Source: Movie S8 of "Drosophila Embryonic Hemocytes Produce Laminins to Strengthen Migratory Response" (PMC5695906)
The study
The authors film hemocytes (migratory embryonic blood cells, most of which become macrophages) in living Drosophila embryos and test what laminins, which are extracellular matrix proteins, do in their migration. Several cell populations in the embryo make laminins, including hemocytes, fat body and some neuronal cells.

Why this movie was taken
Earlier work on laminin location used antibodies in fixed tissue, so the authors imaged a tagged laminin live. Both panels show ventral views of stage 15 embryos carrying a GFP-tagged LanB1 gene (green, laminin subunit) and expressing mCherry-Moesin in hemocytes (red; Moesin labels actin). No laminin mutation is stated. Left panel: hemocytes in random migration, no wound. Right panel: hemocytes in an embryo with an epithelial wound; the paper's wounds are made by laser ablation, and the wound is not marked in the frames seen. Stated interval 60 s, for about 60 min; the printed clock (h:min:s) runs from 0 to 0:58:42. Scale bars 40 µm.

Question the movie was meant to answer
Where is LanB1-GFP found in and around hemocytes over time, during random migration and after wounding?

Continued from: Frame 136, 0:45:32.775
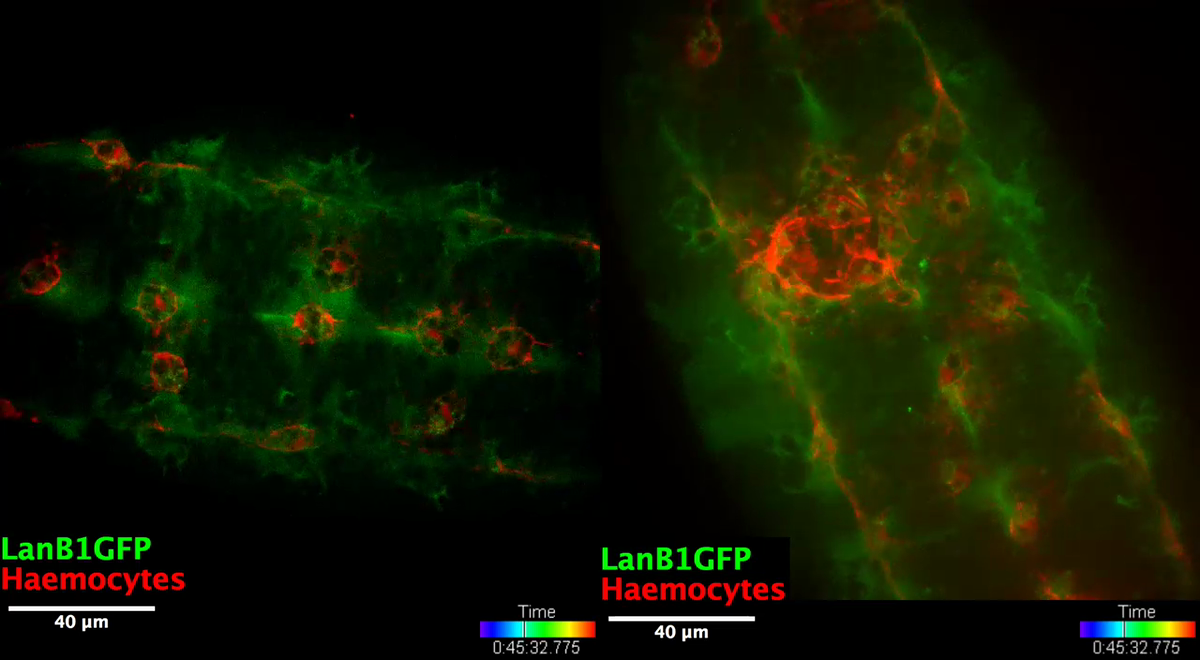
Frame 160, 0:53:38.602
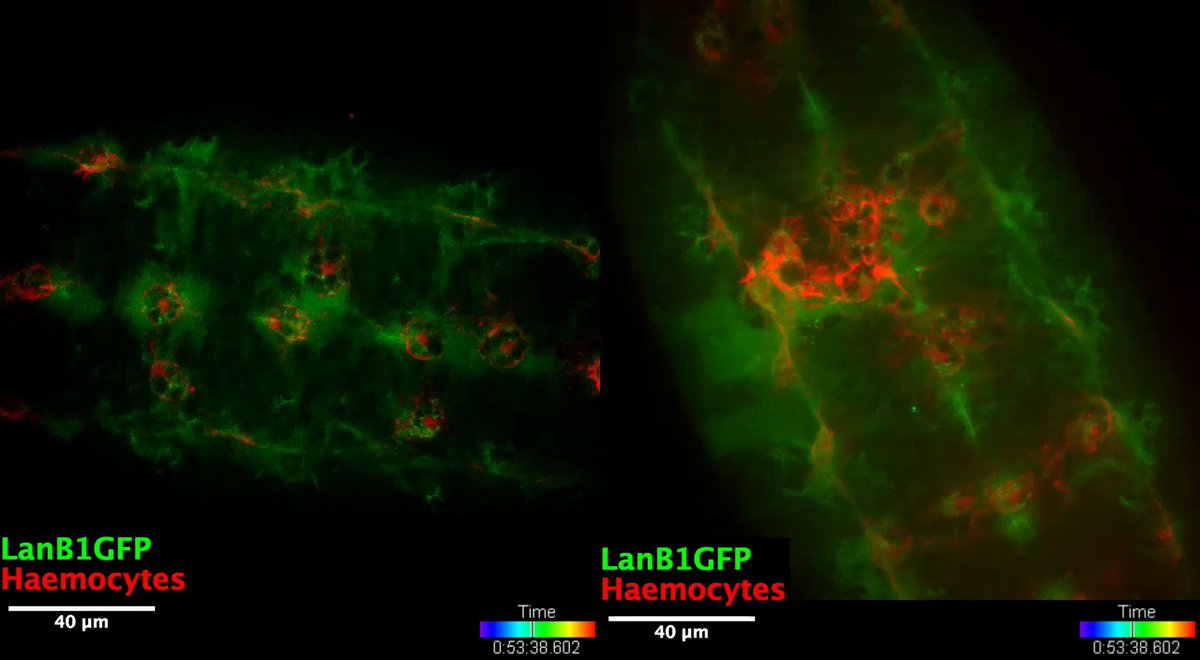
Hemocyte actin fills the wound interior most densely at about 46-48 min and then begins to open. Until about 49.5 min the ring stays closed while branching Moesin bars subdivide its interior. Its anterior arc then breaks up, leaving a dense actin meshwork on the midline and posterior sides, a darker anterior centre, and a separate Moesin-rich group beside the near lateral line, around a dark compartment that could be a phagocytic vacuole or a remaining gap. Crowded cells spreading over one another would explain this, though a focus shift may exaggerate it. In other fly embryo wounds, several macrophages pull at the same necrotic corpses and struggle to engulf them (PMC11392819), so repeated failed engulfment is possible here.

Diffuse LanB1 does not accumulate inside, and the LanB1-poor zone stays about 27 µm wide. The posterior band is distinct again, so its earlier loss was probably covering or focus. The midline hemocyte farther posterior moves about 6 µm toward a newly flattened neighbour, baring its unchanged laminin strand, while a new chain links the posterior midline to the opposite lateral line.

In the unwounded embryo, hemocytes alternately round up and flatten along the laminin tracks without clustering. The puncta-bearing cell slows near the lateral side, its LanB1 cluster still bright.

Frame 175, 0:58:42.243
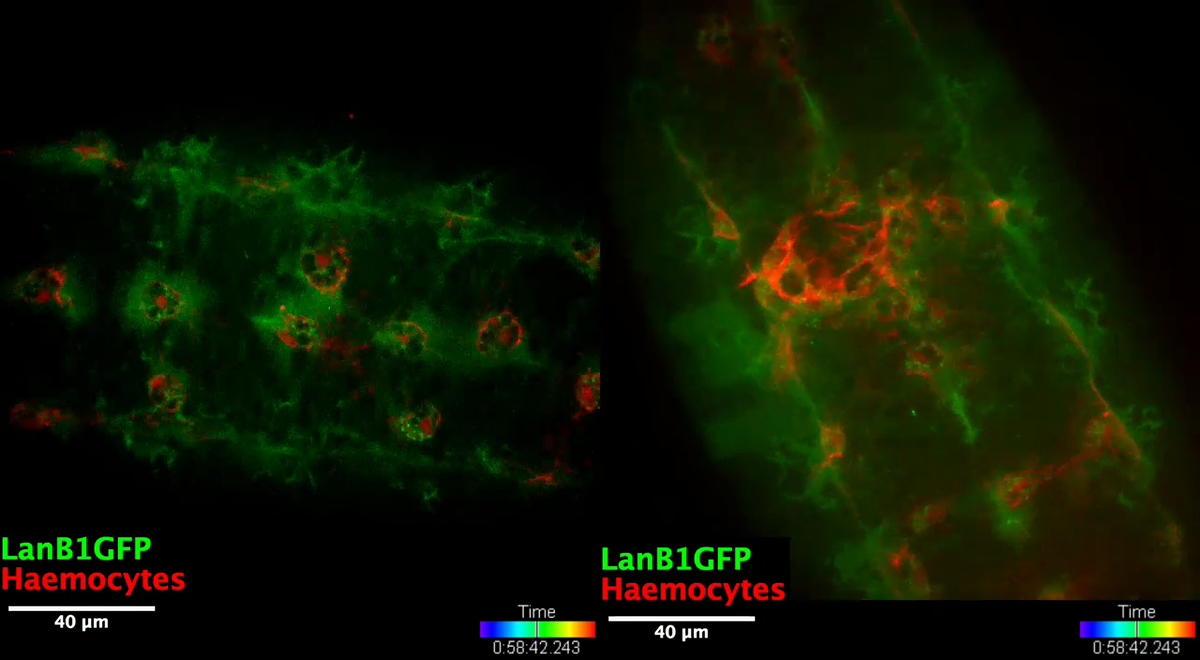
The hemocytes' actin meshwork opens into a ring rather than sealing the wound. Within about a minute, the dense midline-side meshwork gives way to a dark centre, and by the end thin, branching Moesin strands cross a space about 20-25 µm wide. The strands may be actin bundles in lamellae stretched over the wound; a different focal plane could produce part of the change. The round near-lateral compartment stays Moesin-bounded throughout, favouring a large vacuole over a passing gap. A smaller Moesin ring on the midline side tightens and vanishes, perhaps a closing phagocytic cup.

Diffuse LanB1 still does not fill the wound, which narrows only to about 25 µm, and the posterior strand persists as the adjacent hemocyte compacts. Small LanB1 puncta now appear among the hemocytes inside the zone, more like cell-borne material than a new sheet of matrix. The anterior chain to the opposite lateral line also disappears.

In the unwounded embryo, hemocytes stay spaced, and the laminin strand remains. The puncta-bearing cell has carried its LanB1 about 20 µm from the midline cluster since about 36 min. Across the hour, LanB1-GFP therefore has two forms: persistent matrix tracks, and puncta that move with individual hemocytes, from secretion, uptake or both.

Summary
Hemocytes crawl between epidermis and nerve cord along midline and lateral tracks rich in laminin, a secreted matrix protein. In the unwounded embryo, vacuolated hemocytes spread out from crowded groups, mostly between 0 and 41 min, at about 1-3 µm/min, alternately rounding up and flattening. Contact repulsion may contribute. The main LanB1-GFP tracks remain as cells come and go, though part of the midline strand is less distinct by 58:42.

In the wounded embryo, the wound was probably made between the 13:09 and 14:10 frames: imaging settings change, one hemocyte vanishes, and LanB1 specks remain near its place. Midline laminin beside the site fades or shifts away by 17-19 min, leaving a LanB1-poor zone about 31 µm wide with a curved laminin edge that sharpens at about 20-22 min. Hemocytes converge from several sides by 32 min, form a nearly continuous actin-rich ring by 37 min and extend inward at 41-48 min. The ring then breaks open and ends as a strand-crossed ring at 58:42, around a zone still about 25 µm wide. Guidance by wound signals is likely but not tested here.

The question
The movie answers partly. Around hemocytes, LanB1-GFP lies mainly in strands and patches along the midline and lateral lines, which outlast individual cells' visits (0:00, 14:10, 41:29, left). It is also carried by hemocytes: bright puncta travel with one cell before wounding (7:05 to 13:09, right) and about 20 µm with another in the unwounded embryo (37:26 to 58:42, left). Overlying matrix cannot explain these, but newly made and engulfed laminin cannot be separated. After wounding, LanB1 marks a thin rim and is sparse inside (32:23, right). Diffuse signal does not build up there as hemocytes gather; only puncta appear among the cells (58:42). I saw no clear deposition by a moving hemocyte. Changes in settings, mCherry fading, focus and one embryo per condition limit the comparison.

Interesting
1. The laminin rim is partly visible before hemocytes cover it, and nearby midline laminin shifts away soon after wounding. Existing matrix pushed or stretched aside by tissue damage would explain both. Confidence is moderate. Wounding embryos that lack hemocytes, or carry photoconvertible laminin, would separate displacement from new secretion.

2. The hemocyte ring closes inward, then opens again, while the LanB1-poor zone narrows only slightly. Hemocytes may repeatedly spread lamellae and fail to engulf necrotic cells; in other fly embryo wounds, macrophages show such frustrated phagocytosis (PMC11392819). Confidence is low, because focal plane could produce much of this. Fast z-stacks with membrane and cell-death markers would test it.

3. Some hemocytes carry far more LanB1 puncta than their neighbours. They could be secreting laminin or digesting engulfed matrix. I am fairly sure the puncta move with the cells, but not of their origin. Markers for secretory vesicles and phagosomes, or LanB1-GFP made only by hemocytes, would decide.

4. Hemocytes respond unequally: some join the ring, while posterior cells stay linked to the opposite lateral line at 32:23 and 58:42. Distance, adhesion or corpse load could set responsiveness; in other work, engulfing corpses primes hemocytes to respond to wounds (PMC4912690). I am fairly sure of the difference but not its cause. Tracking cells against distance and vacuole number, with and without apoptosis, would help.

